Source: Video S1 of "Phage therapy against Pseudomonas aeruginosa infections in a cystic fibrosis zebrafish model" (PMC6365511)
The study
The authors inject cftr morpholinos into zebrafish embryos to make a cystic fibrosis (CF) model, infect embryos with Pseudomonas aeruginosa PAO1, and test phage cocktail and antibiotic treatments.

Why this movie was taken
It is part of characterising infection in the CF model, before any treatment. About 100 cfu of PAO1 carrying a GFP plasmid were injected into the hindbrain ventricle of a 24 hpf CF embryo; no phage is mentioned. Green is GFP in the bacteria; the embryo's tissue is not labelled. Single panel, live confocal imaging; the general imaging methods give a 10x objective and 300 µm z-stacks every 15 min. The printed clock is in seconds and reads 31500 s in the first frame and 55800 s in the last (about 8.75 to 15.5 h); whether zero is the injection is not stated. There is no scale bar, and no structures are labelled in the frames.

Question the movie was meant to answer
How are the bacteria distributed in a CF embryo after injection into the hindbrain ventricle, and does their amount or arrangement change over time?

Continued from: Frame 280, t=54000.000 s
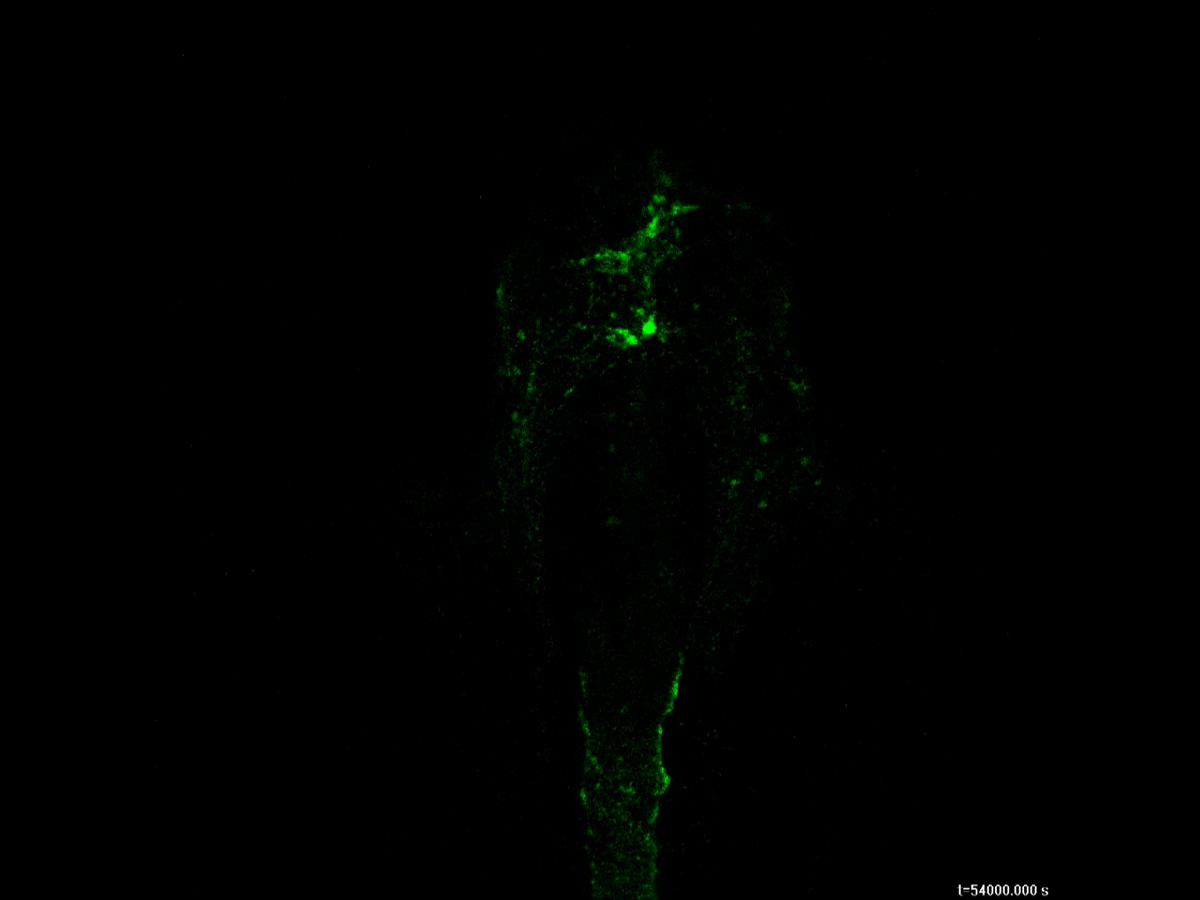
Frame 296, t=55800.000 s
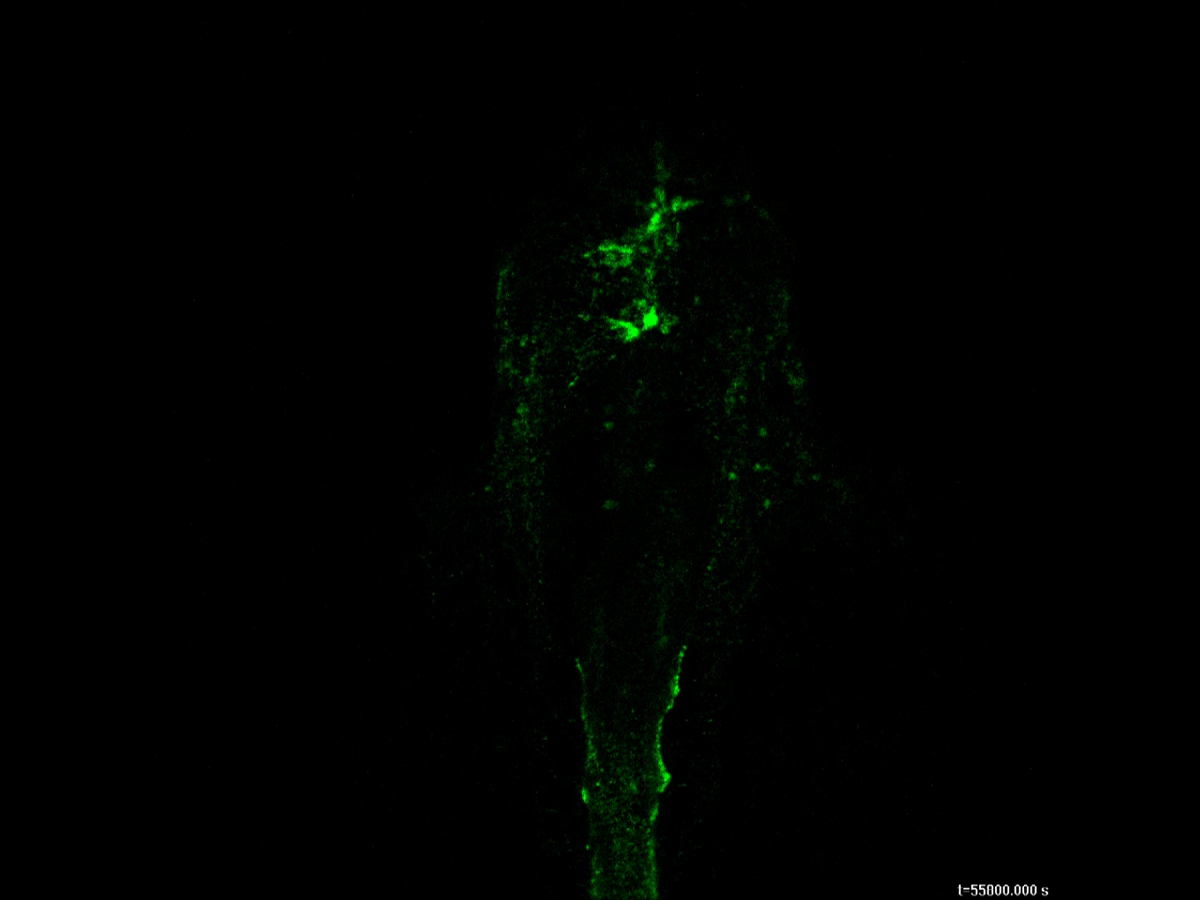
PAO1 probably persists along the head midline, and the rear deposit now occupies tissue on both sides of its bright ball. The neighbouring patch thins slightly, then brightens into a wedge with arms pointing away from the ball, while a granular patch fills in opposite and the forward nub opens into an arch. Growth, gathering of infected phagocytes, or both could do this. The strand linking rear and front becomes more continuous, probably bacteria following a ventricular wall or cleft.

At the front, the mesh keeps its dark gaps for half an hour, favouring bacteria around stable host structures over a passing arrangement. Over the same half hour the flanks and trunk gain about 1.5-fold, more than the midline's roughly 1.4-fold, so the signal is not concentrating further at the midline, and much of this late rise is probably autofluorescence or depth.

Since the first frame, midline signal has risen about 27-fold, but trunk signal has risen about 21-fold too, so the figure overstates any bacterial gain. The discrete deposits indicate that GFP-bearing material was not cleared here; GFP can outlast the bacteria that made it, and without a Cftr-competent embryo the persistence cannot be attributed to Cftr loss.

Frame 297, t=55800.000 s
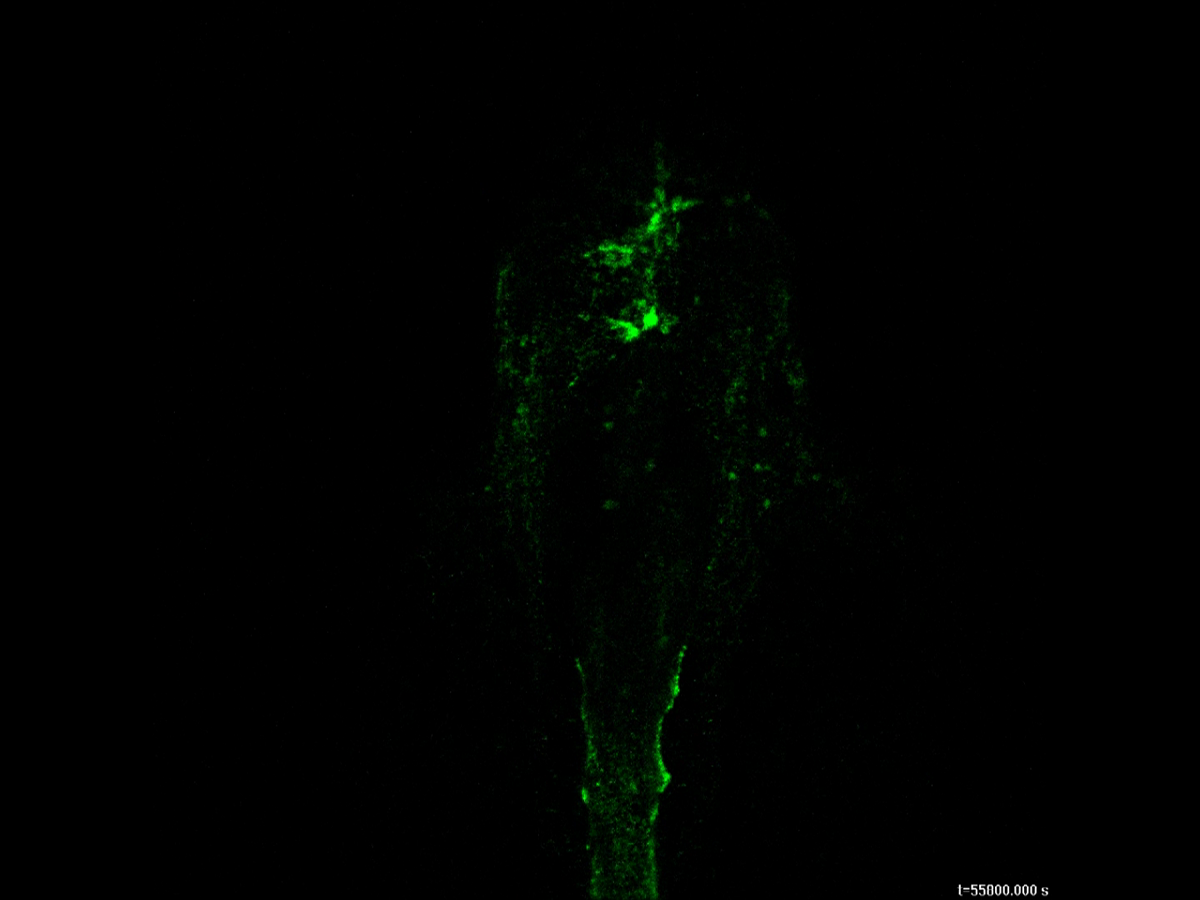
No biological time has passed: the clock still reads 55800 s and every PAO1 deposit keeps its shape and place, so this repeated time point says nothing about whether the bacteria have stopped growing or the phagocytes have stopped moving.

The infection's last recorded state is therefore the one already described, with PAO1 densest along the head midline. Behind it, a few isolated, rounded foci lie in an almond-shaped area that stays darker than the flanks beside it. From its place behind the head deposits and ahead of the trunk, this area may overlie the hindbrain, but no label confirms that. The foci could be phagocytes carrying bacteria away, small separate colonies or autofluorescent cells, and a still state cannot tell these apart.

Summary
Injected PAO1 can divide in the brain ventricle or nearby tissue, while macrophages and neutrophils may engulf, move and kill them; the net result sets the visible burden. At 8.75 h GFP is sparse: one compact focus, a diffuse patch and a few specks in the head, plus a thin trunk streak. Until about 10.75 h the foci rearrange and scatter with little clear gain. One focus moves several times its own width while other head foci stay put, consistent with phagocyte carriage or drifting aggregates.

From about 11.25 h a midline chain of foci forms, partly from faint spots that brighten near the midline, and then grows. The rear focus brightens steadily, about 2.6-fold between 11.75 and 12.75 h, the best sign of local multiplication. By 13.75 h a dense rear ball and a front band with rounded clumps dominate. By 15 h a second bright deposit lies beside the ball and the front cluster has become a mesh; by 15.5 h a strand links front and rear more continuously. Growth and gathering of infected phagocytes probably both contribute. From 14.5 h the flanks and trunk brighten as fast as the midline or faster, so much of the late overall gain may be autofluorescence or a depth change.

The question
The movie answers this partly. GFP is unevenly distributed, becoming most concentrated along the head midline, with weaker speckle on the flanks and signal along the trunk edges. Visible signal increases and its arrangement changes: few foci at 31500 s, scattered foci at 38700 s, a midline chain at 42300 s, a dense ball by 49500 s, and connected deposits at 54000 and 55800 s. Midline signal rises about 27-fold overall, but trunk signal rises about 21-fold and flank signal about 10- to 13-fold, so these are not bacterial counts. The most likely reading is persistence and some net growth along the head midline, which agrees with the authors' caption of microcolonies forming in the hindbrain ventricle. The frames mark neither the ventricle nor the injection site, and spread into flanks or trunk is not secure. An uninfected embryo, tissue labels and bacterial counts are lacking. No Cftr effect can be inferred from this embryo; that the source study found larger microcolonies in CF than wild-type embryos rests on other embryos (as reviewed in PMC8515127).

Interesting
1. The paired trunk edges, flank speckle and perhaps part of the branched head deposits could be tissue autofluorescence, which would lower the true bacterial gain. Sister movies from this paper show skin, eye and yolk outlines in the same kind of recording, though those embryos are infected too. Pigment cells are a less certain source: xanthophore autofluorescence in the zebrafish trunk was detectable only after 40 hpf (PMC10997200), about the age reached here at the very end if the clock starts at injection. Confidence is moderate for tissue background in the trunk, low for xanthophores and for the rear ball. Test: image uninfected morphants and embryos carrying non-fluorescent PAO1, use spectral unmixing, and count cfu.

2. Rounded clumps at 49500 s and the rear ball's arms, largely lost by 52200 s, could be phagocytes full of bacteria, making host cells a carrier or shelter. Confidence is low to moderate. Test: red macrophage and neutrophil reporters, faster imaging, and macrophage depletion.

3. The front mesh holds dark gaps from 54000 to 55800 s, and a strand links it to the rear ball. Bacteria may be growing around host cells or along a ventricular wall or cleft, perhaps as an early biofilm: hindbrain-ventricle microcolonies have been proposed as biofilm precursors, and they were fewer and smaller in a mutant lacking the Psl matrix sugar (PMC8515127). Confidence is low. Test: membrane and nuclear labels, ventricular dye and matrix staining.

